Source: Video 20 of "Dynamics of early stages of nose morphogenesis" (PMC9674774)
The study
The author films living chicken embryos by time-lapse video microscopy, and uses tissue tracking in many of the films, to study how the nasal pit and nearby parts of the face take shape.

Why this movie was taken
It is a close-up of the nare (nostril) ridge in the nasal area, described as the best resolution possible with the system, to complement lower-magnification views of the same region. The embryo is untreated and unstained: ordinary white light, no fluorescence, with a double slit to enhance contrast, so grey levels show surface relief and tissue texture, not a marker. Single panel, 60 frames. Scale bar 100 µm. No clock is printed; frame interval, duration and orientation are not known from the text available. The identification rests on file order (file 1 is a document, so file 21 should be Video 20); its own caption is missing, and one sentence in the paper instead calls Video 20 a film of ear formation, so the organ is not fully certain.

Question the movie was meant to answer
How do the tissue and cells at the nare ridge move and change shape over time?

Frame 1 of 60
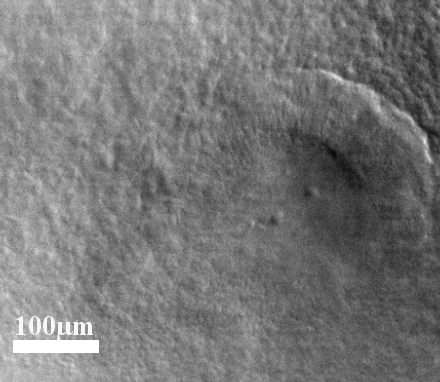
The embryonic face is folding a flat sheet of ectoderm into a pit. In chick embryos, the olfactory placode, a thickened patch of head ectoderm, sinks inward while its margin rises into a ridge that becomes the nostril rim. In other chick work, placode cells narrow at their apices through RhoA/ROCK-dependent actin, and blocking ROCK or BMP signalling stops the olfactory pit forming (PMC4736041). Neural-crest-derived mesenchyme beneath probably swells the surrounding prominences as well. The organ is the nose and not the ear: a wider film of this same embryo shows the same pit beside the eye, labelled as nasal territory. The film asks how tissue and cells at this ridge move: whether the lip advances, rolls inward or is pushed up from outside.

At the start, folding is already under way but lopsided. A sharp lip curves for roughly 250 µm around the side of a shallow hollow that faces away from the probable mouth edge, with a darker crease about 80-90 µm inside it where the wall probably turns into the floor. Opposite the lip, the floor passes into flatter ectoderm without a clear edge, although oblique lighting may hide a slope that faces the other way. Beyond the lip, the ectoderm is cobbled with bumps about 10 µm across, probably individual surface cells, whereas the hollow looks smoother. Two small bumps on the floor, perhaps rounded cells or debris, may serve as landmarks for movement.

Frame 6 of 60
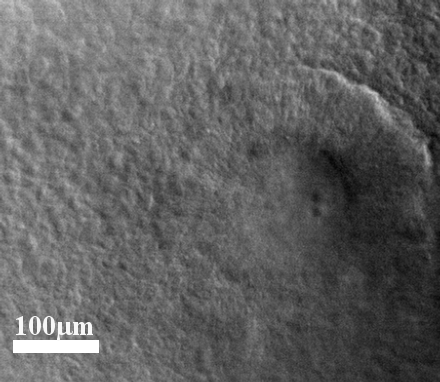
The rim of the pit shows no lasting advance over this interval, and the inner fold shows no lasting change that focus could not explain. Midway the lip looks shorter and lobed along its side, but it returns to nearly its starting arc, so this was more likely a change in focus than rolling of the rim. In the wider film of the same embryo, the distance from eye to pit stays at about 910 µm through these frames, so there is little sign of the head turning either.

The crease turns more steeply in the first step, then blurs and slopes more gently again, and ends as a short, steep, curved line. The wall may be bending along a new line, perhaps as placode cells change shape, but the back-and-forth fits a moving focal plane better.

The two floor bumps go from about 50 µm apart to about 30 µm in the first step, disappear midway, and return about 18 µm apart, while the rim held its place. Epithelial contraction that large should have distorted the surrounding floor, so they are probably loose cells or debris, if they are the same pair; my suggestion to use them as landmarks was unsafe.

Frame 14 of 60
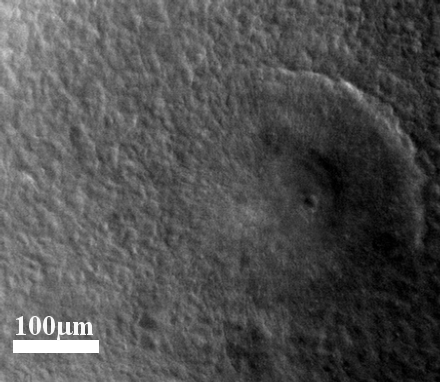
The raised rim can be followed farther around the pit, but a turning head may be revealing it and not the margin recruiting new ectoderm. The lip lengthens at its eye-side end, reaching about 35-45 µm farther into the smoother ectoderm when measured from the floor bump, which cancels most of the drift. The gain builds over several frames, so it is more convincing than the earlier flicker in the lip. Late in the interval, however, the eye and pit begin to draw together in the wider film of the same embryo, by about 4%, which suggests that the head has started to roll and that the light now catches a different part of the slope. Toward the other end, broken, lobed segments become a more even arc, which improving focus could explain.

The rim and inner crease shift together by roughly 10 µm, mostly as drift, so the opening has not clearly narrowed. If the rim really is extending around the pit, neighbouring cells may be bending in turn under placode tension, or mesenchyme may be lifting the margin; surface relief cannot separate these.

The paired floor bumps now appear as one ringed body, perhaps a rounded cell overlapping or having lost its neighbour.

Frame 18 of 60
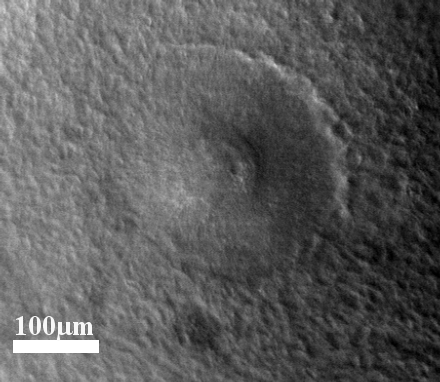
The pit travels as a whole but does not visibly close, so this interval is mostly displacement of the tissue. Lip, crease and floor bodies shift together by roughly 90 µm, slowly at first, then mostly in one last step as focus returns. The eye moves with the pit in the wider film of the same embryo, so the whole head moved. It did not only slide: the eye-to-pit distance shortens by about 6%, and the ectoderm just beside the pit on its eye-and-mouth side by about 7%. A rolling head would foreshorten the face this way, although contraction of the nasal ectoderm could add to it. Relative to the floor bodies, the lip is only about 5-10 µm nearer, within measurement error.

The raised rim is traced about 25-30 µm farther at its eye-side end. That gain appears mainly in the first step and then holds, and the roll of the head could produce it, so it is weak evidence for recruitment of ectoderm.

With focus restored, smooth floor gives way to cobbled ectoderm also on the side of the pit where no lip stands. The placode may therefore be a nearly round patch raised along only part of its margin, perhaps because tension or mesenchymal support is uneven, or because the oblique light shows only one slope. The floor body again resolves into several granules, weakening my suggestion of overlap or loss.

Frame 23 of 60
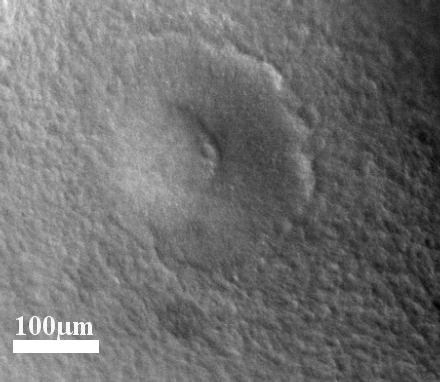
The wall-floor fold comes into sharper view, while the pit does not clearly close. The inner crease, broad and curved at first, lengthens into a crisper, straighter groove over the last few frames, now about 12 µm from the floor body instead of roughly 25 µm. Placode cells may be tightening that bend by apical constriction. A rolling head would also slide a deep groove sideways against the surface, and the wider film of the same embryo shows the eye-to-pit distance shortening by another 6% here, so the change of view is a serious alternative. Focus probably contributes as well, since the outer ectoderm softens at the same time.

On the side I described as lacking a lip, the boundary between smooth floor and cobbled ectoderm gradually becomes a short curved step. The margin may be starting to rise there, although tilt could also bring out relief already present.

The existing lip breaks from an even arc into lobes, perhaps because it bends unevenly. A rounded surface bump just outside it remains about 15-20 µm from the edge, so ectoderm is not visibly rolling inward there. Bump, lip and floor body shift together by about 40 µm, mostly drift. The lip comes at most 5-8 µm closer to the floor body, too little to call closure.

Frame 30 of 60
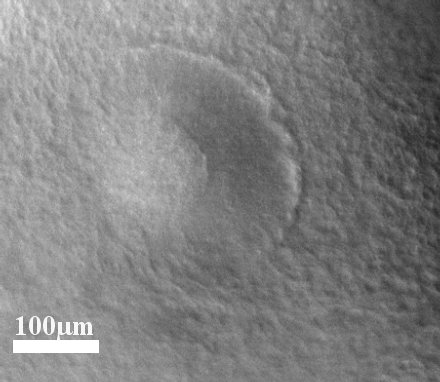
The pit begins to narrow, as the rim closes on the floor body. The lip comes about 10-13 µm nearer to that body over successive frames, from roughly 115-120 to 103-109 µm. Contractile tension in the placode, or mesenchyme swelling behind the rim, could draw them together. The head is still turning slightly, with the eye-to-pit distance in the wider film of the same embryo shortening by about 5%, so some of this is probably foreshortening.

The groove also closes on the floor body, from about 12 to 5-6 µm away, while the wall between groove and lip stays roughly 100-105 µm wide. The floor may be tucking under a steepening wall, as continued apical constriction of placode cells would produce, but a loose cell settling into the groove or a change of view would look similar. The body thins to a sliver only in the last step, when focus jumps from the groove to the lip, so that loss is not evidence of tucking. The lip returns in the same step as a smoother, nearly continuous arc.

The bump just outside the lip can no longer be followed, so local inward rolling is now untested. The curved step opposite the lip persists for most of the interval but disappears on the same refocusing, which weakens my suggestion of a newly rising margin there; the step may simply lie at a different depth.

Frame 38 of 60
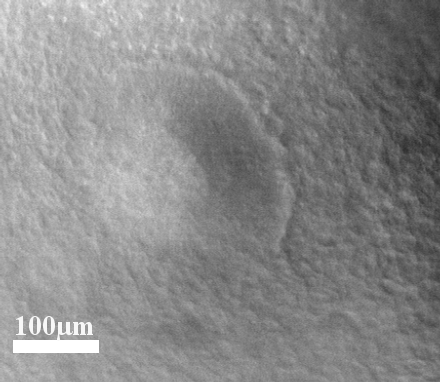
The pit continues to narrow from the side of its lip. With the lip in focus at both ends of the interval, the wall beside it shrinks from about 105 to 95 µm, mostly in the last few frames, and the arc becomes flatter and more oblong. Contractile tension in the placode, or mesenchyme swelling behind the rim, could push that margin inward. Part of the final step coincides with refocusing onto the lip. The eye-to-pit distance in the wider film of the same embryo now shortens by only about 2%, so a roll of the head in that direction accounts for little of it, although a small tilt could still foreshorten a steep wall.

A row of surface bumps outside the eye-side part of the lip stays roughly 25 µm from it while both drift with the pit, so ectoderm there is not visibly rolling over the rim.

The floor body returns clearly beside the groove before fading again as focus shifts to the lip. The groove and lip sharpen at different times, supporting a real depth difference between them.

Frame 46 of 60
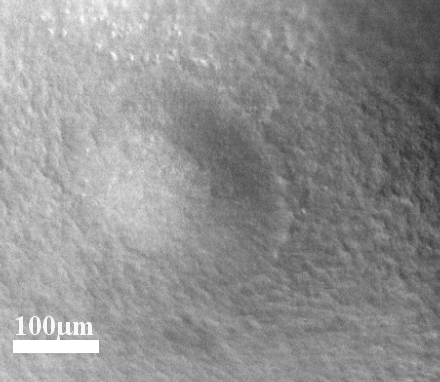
The pit keeps its narrower shape and may still be closing slowly. Beside the lobe of lip farthest from the eye, the wall measures about 85-95 µm from groove to lip, roughly 3-6 µm less than at the start of the interval, which is close to the error. Persistence fits a lasting change in wall shape. The face around it is nearly still, with the eye-to-pit distance in the wider film of the same embryo changing by less than 1% and the ectoderm across the pit shortening by about 2% at most, so general foreshortening is a poor explanation, although a small tilt still matters for a steep wall.

The ectoderm beside that lobe is not visibly rolling into the pit. A small surface granule, probably a cell bump or attached debris, stays about 12-15 µm outside the edge while lip and granule drift together by a similar amount. If it is fixed to the surface, rim and adjacent ectoderm are moving as one sheet here.

The eye-side part of the lip fades gradually, leaving mainly a short lobe distinct by the end, while bumps beyond it stand out more. This is probably a focal change across a tilted rim and not loss of the ridge, so the apparent flattening of the eye-side wall in the last frames is not safe evidence of contraction.

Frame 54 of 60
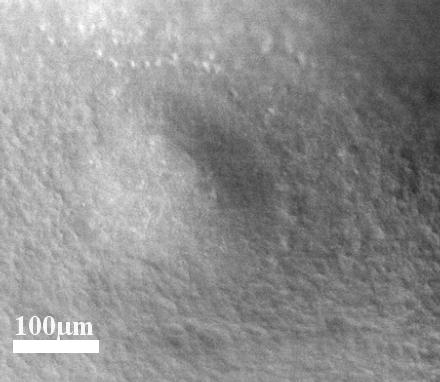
The pit holds its shape, with no reliable sign of further closure. While the lip stays readable, the wall beside its lower lobe remains roughly 85-90 µm wide from groove to lip, close to the width in my last note. It then appears to shrink by about another 10 µm, but only in the last two frames, as the lip blurs, so I would not call that contraction.

The ectoderm beyond the upper rim shows no measurable stretching along its length. Its row of bumps shifts by several µm but still spans about 120 µm, with similar spacing, so these cells are probably being carried passively as one sheet.

The groove reappears as a crisp, curved boundary with granules beside it, probably the floor body, while the lip fades. This again supports a real depth difference between floor and rim. The granule outside the lower lip is lost early, so inward rolling there cannot be tested further.

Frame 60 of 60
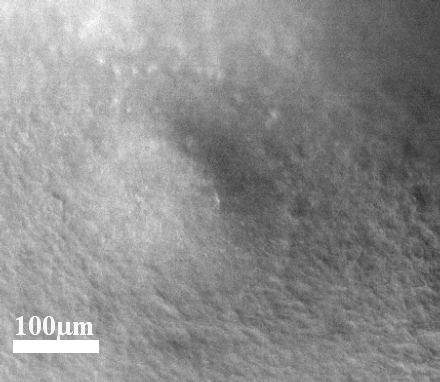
The pit ends the film still open, with its rim and surrounding ectoderm carried along nearly as one sheet. The row of bumps beyond the eye-side rim shifts gradually by about 8-10 µm, yet still spans roughly 120 µm. The granule beside the groove moves a similar distance, so those cells are not visibly streaming over the ridge. Differences of a few µm between landmarks are within error.

The inner groove stays distinct and can be traced straighter and farther from the eye, down to the granule, while its eye-side end blurs late. The wall-floor bend could be extending, perhaps through apical constriction of neighbouring placode cells, but a shifting focal plane explains this equally well. The lip is reduced to a blurred line of spots, which places the wall at only roughly 80 µm wide, the same throughout this interval.

Over the film, movement of the whole head dominates. The best candidate for real shaping is the narrowing between floor and lip, from about 120 µm when the pit came back into focus after its large shift to about 80 µm now. Its first part coincides with the head turning, but its later part continues after the eye-to-pit distance has nearly stopped changing. The early lengthening of the rim is weaker evidence, because it came as the head began to turn. Surface relief cannot tell placode contraction from mesenchymal swelling.

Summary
In chick, the olfactory placode becomes a pit as its ectoderm bends inward and its margin rises into a nostril rim. Other work shows that this needs BMP signalling and ROCK-dependent apical constriction (PMC4736041); mesenchymal growth probably contributes. None of these is visible here. A wider film of the same embryo shows this pit beside the eye, labelled as nasal territory, so the organ is the nose. Times are frame numbers because the interval is unknown.

At frame 1 the pit is already lopsided, with a sharp lip along one side and a gradual slope opposite. The lip becomes traceable about 35-45 µm farther by frame 14, as the head begins to turn. Between frames 14 and 18 the whole head moves and the pit shifts roughly 90 µm. The wall-floor crease sharpens by frame 23. From about frame 20 the lip closes steadily on the pit floor, from roughly 120 µm to about 105 at frame 30, 90-95 at frame 38 and about 80 by the end. Focus fades over the rim late, and the pit is still open at frame 60.

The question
The movie answers this partly for tissue and hardly at all for cells. The rim and adjacent ectoderm move mainly as one sheet: surface bumps keep their distance from the lip in frames 30-46, and a row of bumps keeps its roughly 120 µm span in frames 46-60. No cells visibly stream or roll over the ridge.

The best candidate for shaping is the narrowing between floor and lip, by about a third over frames 18-60. In the wider film the eye-to-pit distance shortens from about 910 to 740 µm, mostly over frames 12-30. Head roll would do this, though contraction of the nasal ectoderm could add to it, so the early narrowing and the rim lengthening (frames 6-14) are doubtful. After frame 38 that distance changes by only about 2% while the wall narrows by roughly 10-15%, so the late part is harder to blame on a general turn. Focus, and a small tilt of a steep wall, still limit confidence. The wall was also only about 80 µm wide at frame 1, measured level with the crease's end away from the eye, so width did not change in one direction. Individual cell shapes are not resolved.

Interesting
The pit may tighten while the face around it holds still (frames 38-60). Placode contraction or mesenchymal swelling behind the lip could do this. I am fairly sure of the measured narrowing, less sure that it is not tilt. Optical sections through time with myosin staining, plus local laser cuts, could separate the causes.

The rim is seen on one side only (frames 1-30), facing away from the probable mouth edge. Mesenchymal support or placode tension may be uneven around the pit. I am fairly sure of the visible asymmetry, less sure of the relief, because lighting is oblique and the view turns. Optical sections with mesenchymal proliferation would help.

Smooth pit surface meets cobbled ectoderm at the lip (frames 14 and 30). The lip may mark a boundary between placode cells with small or flat apices and bulging surface ectoderm. I am moderately sure of the contrast, though defocus inside the pit would smooth it. Scanning electron microscopy, or membrane labelling with placode markers, would test this.

The lip is lobed at times, with a clear notch at frame 30. Groups of rim cells may bend semi-independently, perhaps along stretches of a supracellular actomyosin cable. Confidence is low, because the lobes come and go with focus. Live actin imaging through a focal stack would show whether they persist.

